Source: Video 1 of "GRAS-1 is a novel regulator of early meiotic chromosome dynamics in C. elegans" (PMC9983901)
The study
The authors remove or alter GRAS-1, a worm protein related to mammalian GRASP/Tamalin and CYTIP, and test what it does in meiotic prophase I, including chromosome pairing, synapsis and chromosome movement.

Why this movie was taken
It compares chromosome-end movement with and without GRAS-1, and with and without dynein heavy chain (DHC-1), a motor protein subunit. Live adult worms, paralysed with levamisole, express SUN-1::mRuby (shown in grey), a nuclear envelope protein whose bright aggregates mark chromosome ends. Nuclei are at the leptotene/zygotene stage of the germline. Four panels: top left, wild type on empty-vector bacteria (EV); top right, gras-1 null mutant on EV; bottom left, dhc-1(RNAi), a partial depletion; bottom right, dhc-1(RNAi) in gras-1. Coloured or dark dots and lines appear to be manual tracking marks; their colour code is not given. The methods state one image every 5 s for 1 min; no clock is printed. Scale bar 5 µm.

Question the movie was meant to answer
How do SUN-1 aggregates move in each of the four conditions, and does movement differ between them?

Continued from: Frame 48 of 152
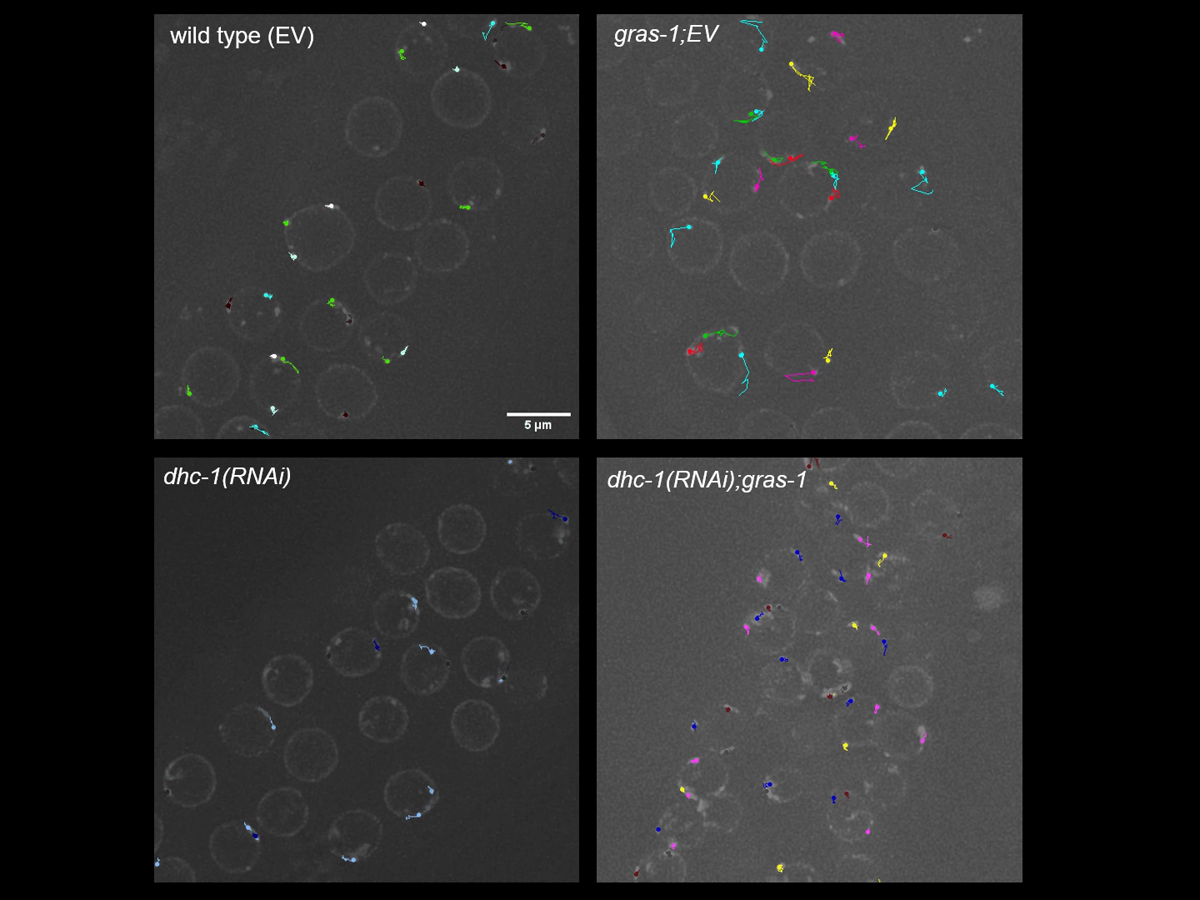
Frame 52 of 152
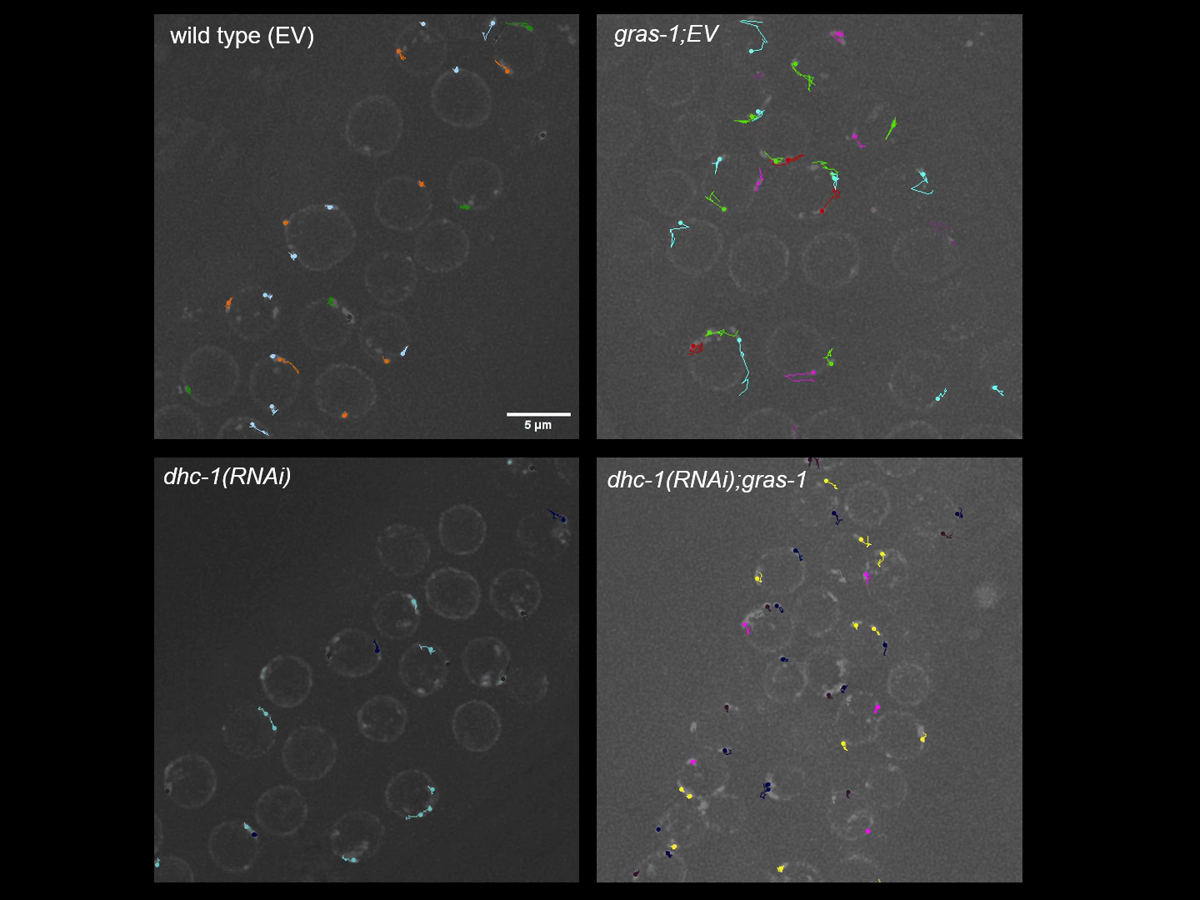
Without GRAS-1, chromosome ends in the same nucleus have switched roles. In the formerly angular gras-1 nucleus, the lower SUN-1 aggregate, nearly still before, slides about 1.2 µm up the rim, while the two upper ones that had just run shift about 0.5 µm. In the nucleus with several aggregates, one end runs about 1.2 µm along the envelope as its near neighbour barely moves, and an end elsewhere shifts about 1.8 µm. Pulling is thus local to each end, probably as dynein engages at one attachment and releases at another. As this is one 5 s step, the fastest run is near 0.36 µm/s. That exceeds the roughly 0.26 µm/s reported at the upper end for wild-type SUN-1 aggregates (PMC2991264), so GRAS-1 loss may permit unusually fast runs, or the track may have linked two faint aggregates.

The approaching wild-type end continues toward its neighbour and is now about 0.6 µm from it. Other traceable wild-type, dhc-1(RNAi) and dhc-1(RNAi);gras-1 ends mostly stay within about 0.5 µm; changed marks leave a few identities uncertain.

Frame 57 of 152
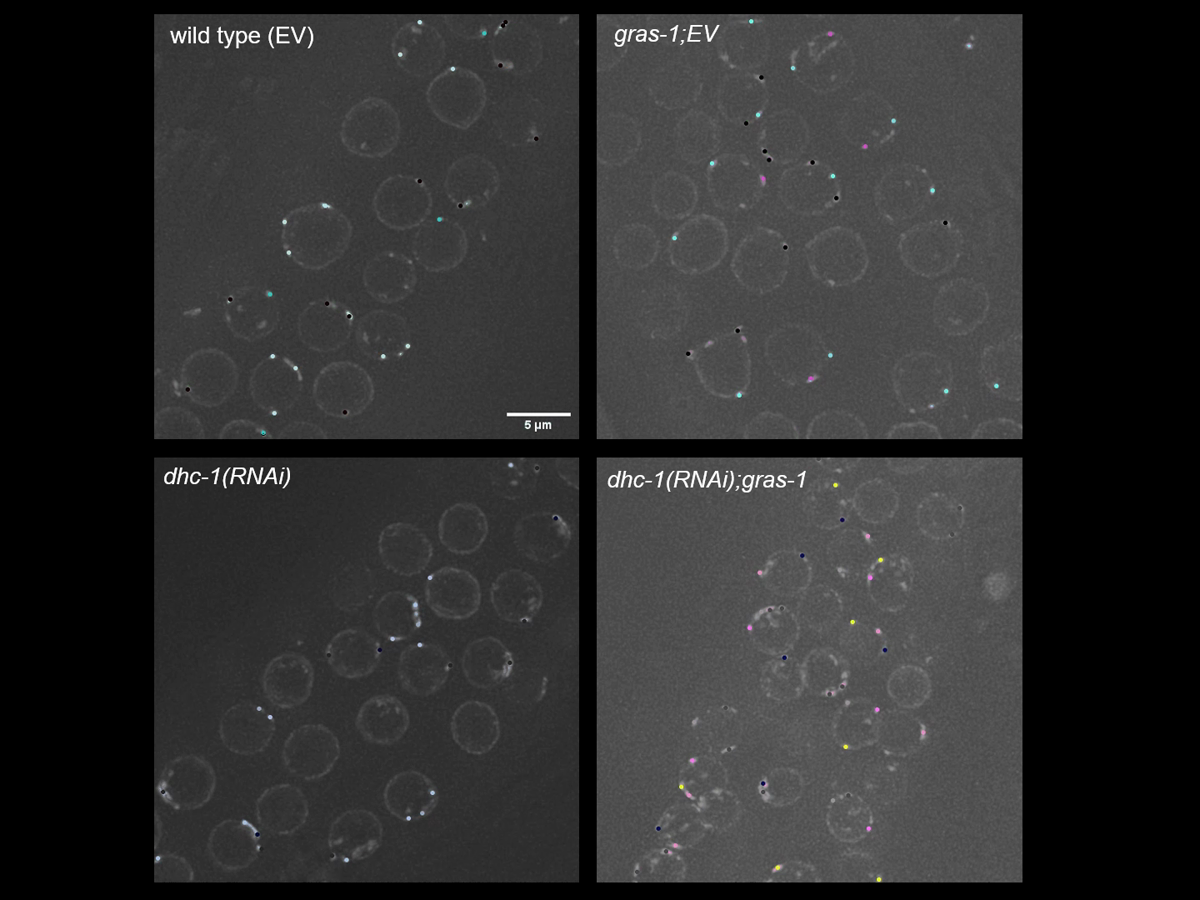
The recording has most likely started again from its first time point: every track is erased, and the three-cornered gras-1 nucleus is angular again with aggregates in its corners. That change is a replay and not renewed pulling on the envelope, so no ends jumped back.

Taken together, the first pass shows what about a minute of movement does. In that gras-1 nucleus, the three SUN-1 aggregates begin roughly 4–5 µm apart and finish on one side of a rounder nucleus. The lower one makes a net trip of about 4 µm, while one upper end moves only about 0.8 µm. The aggregates' initial position at the corners suggests that the attachments transmit force to the envelope, although a focus change could also alter the outline.

Most paths in wild type, dhc-1(RNAi) and dhc-1(RNAi);gras-1 remain compact, with a few wild-type runs above 1 µm. This pattern fits GRAS-1 restraining dynein-driven excursions, though selected tracks in single nuclei cannot prove it.

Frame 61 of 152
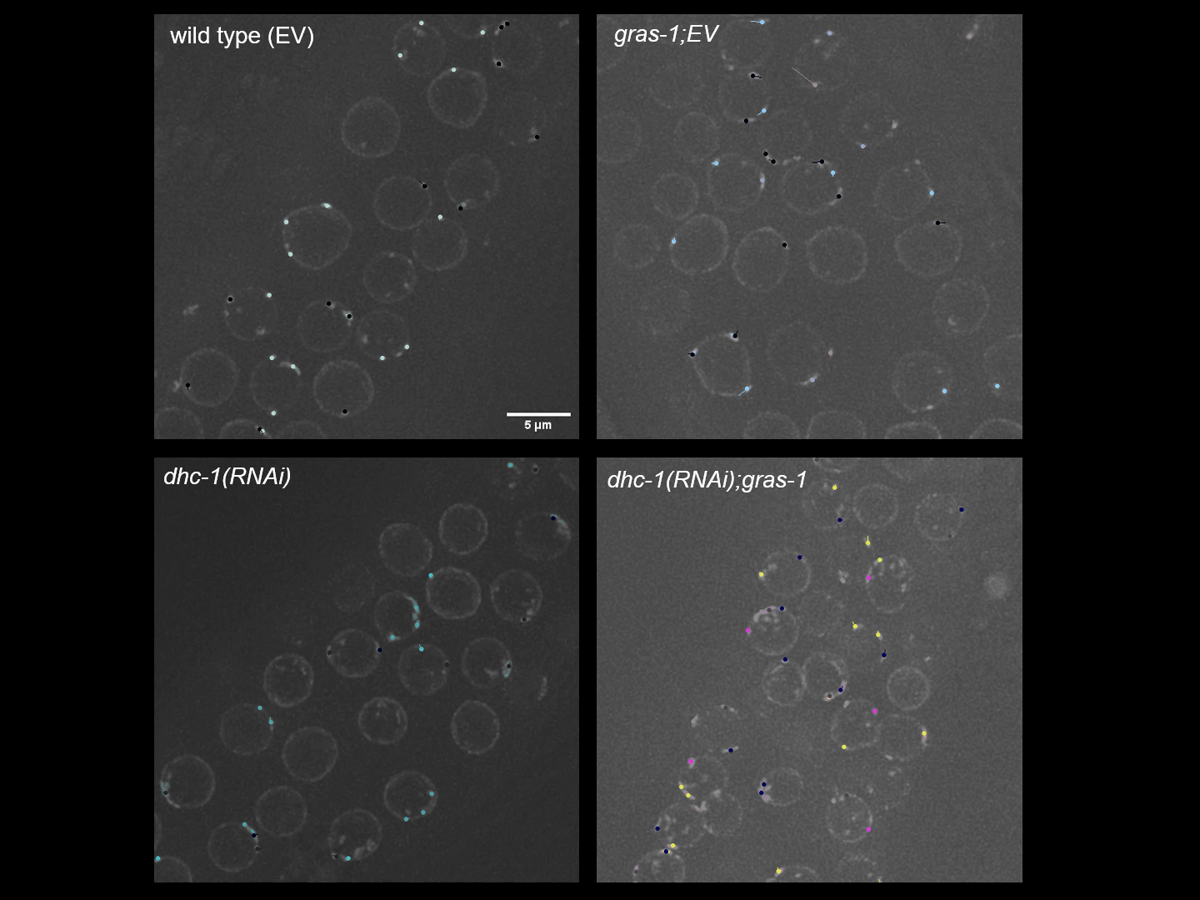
The same chromosome-end movements appear as in the first pass, confirming the replay, so this is not a second independent test. What it does isolate is one 5 s step. In gras-1, one SUN-1 aggregate moves about 2.2 µm, an average above 0.4 µm/s. That is well beyond the roughly 0.26 µm/s reported at the upper end for wild-type aggregates (PMC2991264), and its nucleus dims at the same time, so a focus shift may have made the track link two different aggregates.

The better-supported difference is smaller: several gras-1 ends move about 0.5–0.9 µm. In the angular nucleus, the lower end moves about 0.8 µm and the two upper ends only about 0.4 µm in other directions, as expected if each attachment is pulled separately.

Most wild-type ends shift less than 0.3 µm, with one near 0.5 µm. After dhc-1(RNAi), the aggregate row holds its arrangement and ends barely move. In dhc-1(RNAi);gras-1, even the larger shifts are only about 0.5 µm, part of it tissue drift, consistent with gras-1 excursions needing dynein.

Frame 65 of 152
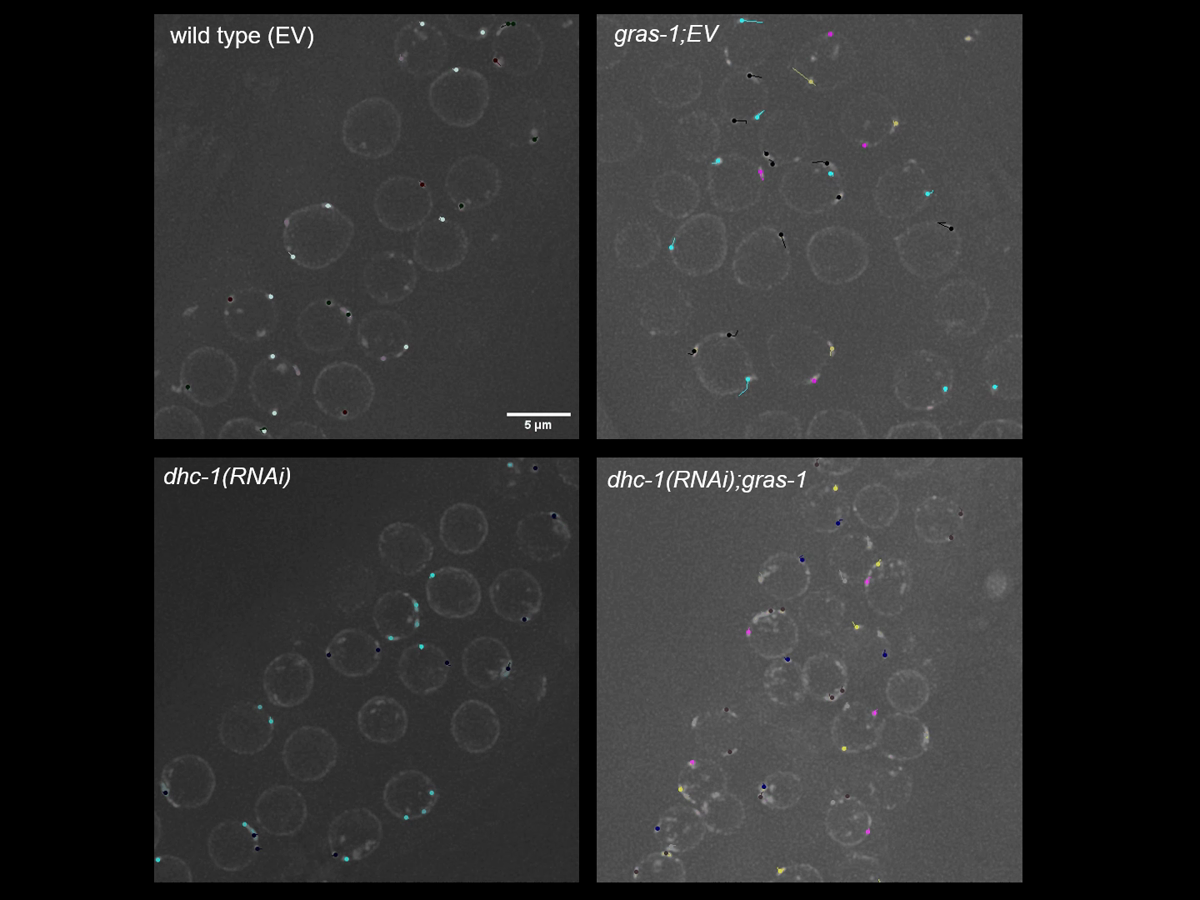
Without GRAS-1, chromosome ends keep changing direction independently. On one nucleus, a SUN-1 aggregate that had slid one way along the rim reverses and travels about 1.1 µm back past its start. Another, near the edge of the imaged field, also reverses, running about 1.6 µm. As this is again one 5 s step, that is roughly 0.3 µm/s, plausible for dynein. In a third nucleus, two neighbouring ends move 0.7–0.9 µm in broadly the same direction while one across the nucleus barely shifts, so rotation is unlikely; probably both are pulled along similarly oriented microtubules.

The angular nucleus is already rounding as its lower end climbs about 0.8 µm, compatible with shifting forces on the envelope or a focus change. The aggregate credited with the 2.2 µm jump stays near its new position, which does not settle its identity.

Traceable ends in wild type and both dhc-1(RNAi) conditions mostly shift less than about 0.3 µm, so normal dynein still accompanies the long gras-1 runs.

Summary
In early meiotic nuclei, chromosome ends gather SUN-1 into aggregates at the nuclear envelope. From other work, SUN-1 and ZYG-12 connect these ends through the intact envelope to cytoplasmic dynein. All four conditions form aggregates. Frames 1–56 hold 13 distinct images, matching one minute of 5 s steps.

Within about 15 s (frame 14), several gras-1 ends had slid along the rim, and the three-cornered nucleus had become rounder. By 20–25 s (frames 18–23), ends in two gras-1 nuclei nearly touched; by 35 s (frame 31), both pairs had separated, and one met again by 45 s (frame 40). At 45–60 s (frames 40–52), some ends stalled, reversed or ran while neighbours in the same nucleus stayed still, so each attachment is probably pulled separately. Wild-type ends moved mostly locally, with a few runs above 1 µm; one slid steadily to within 0.6 µm of a neighbour. Most ends after dhc-1(RNAi), with or without GRAS-1, stayed near their starting positions. Frame 57 restarts the recording, and it restarts again at frame 112, so later frames add no independent evidence.

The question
The movie answers partly. Gras-1 ends clearly move most: over the minute a typical path spans about 1.6 µm, against about 0.4 µm in wild type and 0.2–0.5 µm in the two dhc-1(RNAi) conditions. Some touching paths are counted together, so these are rough. Typical wild-type ends therefore look little different from dynein-depleted ones; what wild type has in addition is a minority of runs above 1 µm, which are rare or absent after dhc-1(RNAi). Frames 23 and 52 show this best, with extended gras-1 paths beside compact ones elsewhere. The paper's second movie shows a similar wild-type to gras-1 difference (about 0.5 and 1.5 µm) in other fields. The pattern fits GRAS-1 limiting dynein-driven movement, because partial dynein depletion largely removes the long gras-1 runs. It does not show how GRAS-1 acts, nor whether the double condition differs slightly from dhc-1(RNAi) alone, where about 0.3 µm of tissue drift is as large as many moves. One field per condition here, selected tracks, uncertain identities, and focus change or bleaching in gras-1 prevent a firm ranking or reliable speeds.

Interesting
First, the gras-1 nucleus with aggregates at its corners rounds as its ends move (frames 1, 23). Attached ends may deform the envelope when pulled, as reported for wild-type SUN-1 patches (PMC2991264). Confidence is low to moderate, since focus could change the outline. Fast 3D imaging with a uniform envelope marker, with and without dynein depletion, would test this.

Second, gras-1 ends nearly meet, separate and sometimes meet again (frames 18, 31, 40). Brief contacts are also usual in wild type, where most last under a minute (PMC2991264), so separation alone does not show a defect. Excess pulling might still shorten contacts or make them more frequent. I am fairly confident of the separations, but not of their meaning. Live labels for a specific pairing center, alongside a synapsis marker, could measure contact number and lifetime in wild type and gras-1.

Third, a row of separate aggregates in one dhc-1(RNAi) nucleus holds its arrangement early (frames 1, 6), then rearranges, with one body shifting about 0.9 µm and others blurring together or leaving focus (frames 31, 48). Dynein knockdown is known to leave many small aggregates instead of a few large ones (PMC3649994), so the row may be ends that have not coalesced. Confidence is low with one nucleus. Counting aggregate size and persistence in 3D across many germlines, then restoring dynein, would test this.

